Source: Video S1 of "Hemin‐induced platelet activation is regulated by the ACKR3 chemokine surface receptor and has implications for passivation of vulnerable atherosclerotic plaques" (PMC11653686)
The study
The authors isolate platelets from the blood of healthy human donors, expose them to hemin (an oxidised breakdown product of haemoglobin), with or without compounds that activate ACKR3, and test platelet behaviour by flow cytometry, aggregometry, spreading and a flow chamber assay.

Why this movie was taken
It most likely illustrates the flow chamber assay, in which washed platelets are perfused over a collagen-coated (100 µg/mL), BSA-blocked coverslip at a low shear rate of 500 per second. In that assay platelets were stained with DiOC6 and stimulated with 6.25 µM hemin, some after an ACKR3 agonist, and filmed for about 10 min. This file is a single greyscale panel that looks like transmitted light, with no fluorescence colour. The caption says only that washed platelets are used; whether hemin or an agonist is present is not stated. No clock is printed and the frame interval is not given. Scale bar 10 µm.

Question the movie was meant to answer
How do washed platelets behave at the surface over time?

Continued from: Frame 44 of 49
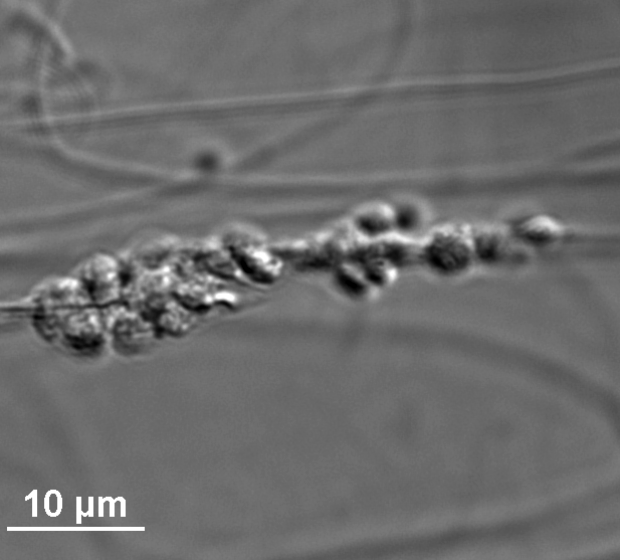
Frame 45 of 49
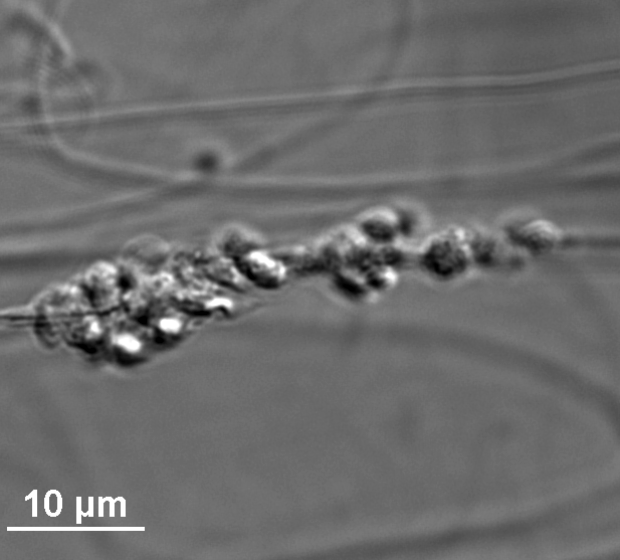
The first aggregate's lower platelets turn together without letting go. In one frame, three granular, rounded neighbours become compact and strongly refractile, and the cleft between two of them closes into a nearly continuous lower edge. The fibre also sinks by about 0.5 µm, so the likeliest cause is the mass rolling on its flexible support and tipping discs edge-on. A synchronous contraction would fit less well, although defocus could add to the change. The clefts were therefore temporary, and retraction remains unproven.

On the upper edge, a faint, smooth dome stands where the oval had turned granular. This reversal again suits a pivoting disc, though ballooning cannot be excluded. The thin refractile body and its trailing line persist, without further shortening.

In the second aggregate, the platelet that swung outward keeps its new place, so its remaining bonds hold it there rather than drawing it back. Two overlapping profiles are still discernible at the tip, so those platelets have probably not fused. The coarse bridging platelet and the one on the separate fibre still hold.

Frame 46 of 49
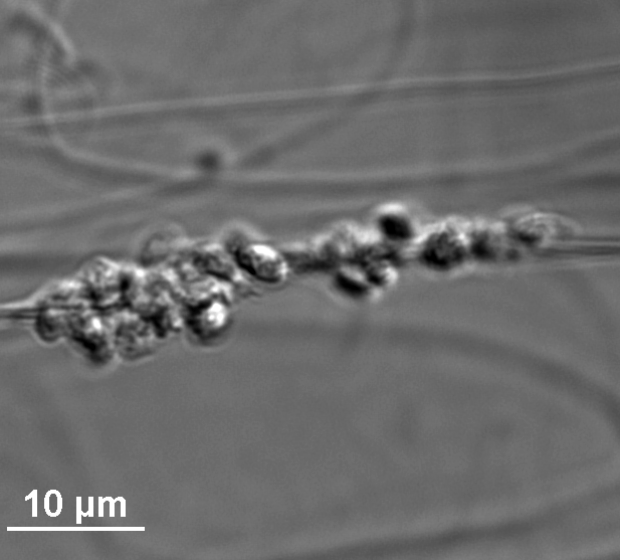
The first aggregate's lower platelets reverse the previous change within one frame: the compact, refractile profiles are granular and rounded again, with clefts between them. Such quick recovery fits discs rocking on a flexible fibre, with some focus change, and weakens contraction further. At the bend-facing end, a rounded platelet now bulges below the mass where the thin refractile body lay. That body may have swung face-on, or a newcomer may have landed on it; its trailing line has mostly gone, leaving short wisps. A tether or process would vanish this way, but a fine collagen strand tilting out of focus would too, so the line stays unidentified. The faint upper dome has moved about 1 µm toward the bend but stays attached.

In the second aggregate, the two upper bodies become one dark, rounded profile, through overlap or loss of one. The coarse bridging platelet holds. The tip lens flattens and extends outward along the fibre, from about 3.4 to 5 µm, and the fibre's strands now separate there; this could be tilting or early spreading, and one frame cannot decide. The platelet on the separate fibre remains.

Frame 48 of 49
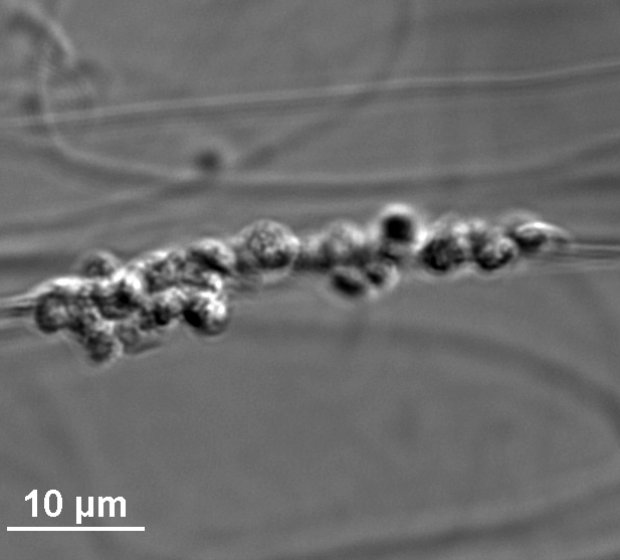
The two aggregates are nearly joined, as platelets held at the first aggregate's bend-facing end slide forward into the stretch between them. The refractile oval there becomes granular and longer by frame 47, while the faint dome that had stood on its near side is gone and a similar dome stands about 3 µm farther toward the bend. By the current frame one large, rounded body, about 4.5 µm across, sits in the stretch. The simplest reading is an already captured platelet rolling along its neighbours on labile bonds and turning face-on over the end platelet; fresh capture cannot be excluded. Its granular interior makes procoagulant ballooning less likely, and αIIbβ3 bridges could now link the two masses, though contact is too recent to call stable.

The first aggregate's lower side loses some bulk: one granular platelet fades to a thin, straight-edged profile, so tilting is likelier than retraction. The platelet bulging below the mass holds.

In the second aggregate, the tip platelet narrows to a refractile cap but keeps a pointed outer tail, so tilting remains likelier than spreading without being settled. Beside the coarse bridging platelet, another resolves into a distinct, rounded body, strengthening that connection or simply turning into view. The platelet on the separate fibre remains.

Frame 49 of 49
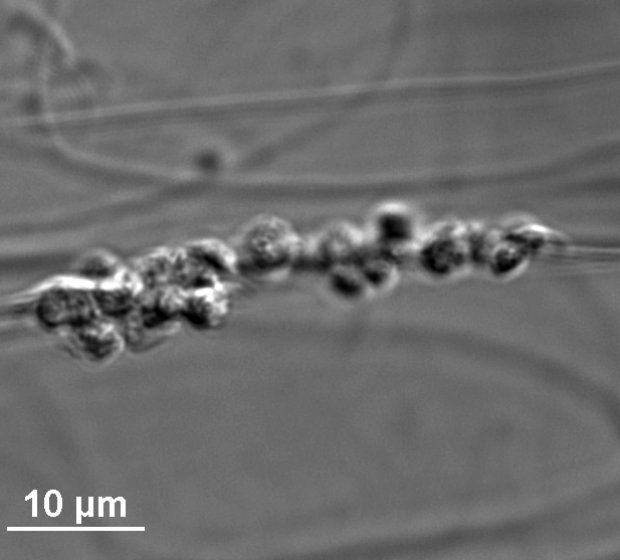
The platelets end the movie as two neighbouring aggregates strung along one fibre, still shifting on their attachments but with no clear capture or loss in this last interval. The large granular body between them keeps its place and size, without further swelling, so the near-join survives another frame, but only a narrow link reaches the second aggregate.

In the first aggregate, the lowest platelet broadens with fine lines along its margin, through tilting, early flattening or short processes. Along the original pair, a smooth, refractile ridge sharpens. It runs straight into the upper strand of the fibre outside the mass, so it may be collagen coming into view with platelets edge-on against it, rather than a change in the platelets themselves.

Beside the coarse bridging platelet, the rounded neighbour swings outward against the tip lens, exposing a paler body, so I overstated that connection's strengthening. The platelet on the separate fibre remains.

Overall, collagen and probably αIIbβ3 supported growth until about frame 37; afterwards the covered area fell by roughly a sixth and then stayed level while contacts kept shifting. Spreading and retraction remain unproven. Without the treatment or a control, hemin or ACKR3 effects cannot be judged.

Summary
Platelets adhere to exposed collagen and then become a surface that holds others. From other work, α2β1 and GPVI support the first step; αIIbβ3, released ADP and thromboxane A2 support the second. No clock is given, so times are frame numbers.

At frame 1, four or five platelets lie at and beyond the bend of an otherwise bare fibre. Two land firmly before the bend by frame 7, and one gains a partner. That pair becomes an aggregate of seven or eight by frame 12, ten or more by frame 14, and takes in the neighbouring pair by frame 19. From frame 23, the loose chain beyond the bend grows into a second aggregate, reaching its farthest platelets by frame 37. The area covered peaks there, at about 250 µm², then falls by roughly a sixth by frame 42 and stays near that level: net growth stops and rearrangement dominates. Some loss, tilting or closer packing could explain the fall. The two aggregates nearly join at frames 48–49, probably as held platelets slide forward. Throughout, platelets arrive, leave, pivot and swing while many contacts hold. Spreading, fusion and whole-mass retraction are never established.

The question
The movie answers partly. Washed platelets attach to fibres, probably collagen, hold newcomers and build two aggregates along one fibre (frames 1, 12, 19, 33 and 49). Many contacts are short-lived: extra platelets beyond the bend vanish by frame 16, and one between the aggregates is seen only at frame 34. Held platelets keep shifting, as the reversal at frames 45–46 shows, so bonds look labile even within stable masses. Rates cannot be given without a frame interval, overlap prevents exact counts, and activation was not measured. With treatment unstated and no control, the movie cannot show what hemin or ACKR3 agonists do.

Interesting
First, attached platelets repeatedly switch between round, lens-like and edge-on outlines (frames 25, 39, 45–46). Many may remain weakly activated discs held by few bonds. I am fairly confident of the pivoting, less so of the activation state. Fast three-dimensional imaging with calcium and PAC-1 reporters, with and without αIIbβ3 blockade, would test this.

Second, growth concentrates on one fibre while neighbouring fibres stay nearly bare (frames 19–49). Released agonists may favour occupied sites; in suspension, P2Y12 or COX-1 blockade reduces aggregation by 6.25 µM hemin [PMC12794464]. Focal height, fibre composition or local flow could also explain it; confidence is moderate. Mapping collagen and flow, then adding apyrase, aspirin or a P2Y12 blocker, would separate these.

Third, the supporting fibre moves as platelets accumulate. At the edge of view it shifts about 1 µm as the first platelet lands, reaches about 1.6 µm by frame 20, then returns and overshoots by frame 43, more than the roughly 0.5 µm drift of the background. This back-and-forth fits drag on a loose, increasingly loaded fibre better than steady platelet traction, but confidence is low. Stopping flow or adding blebbistatin while tracking the fibre would help.

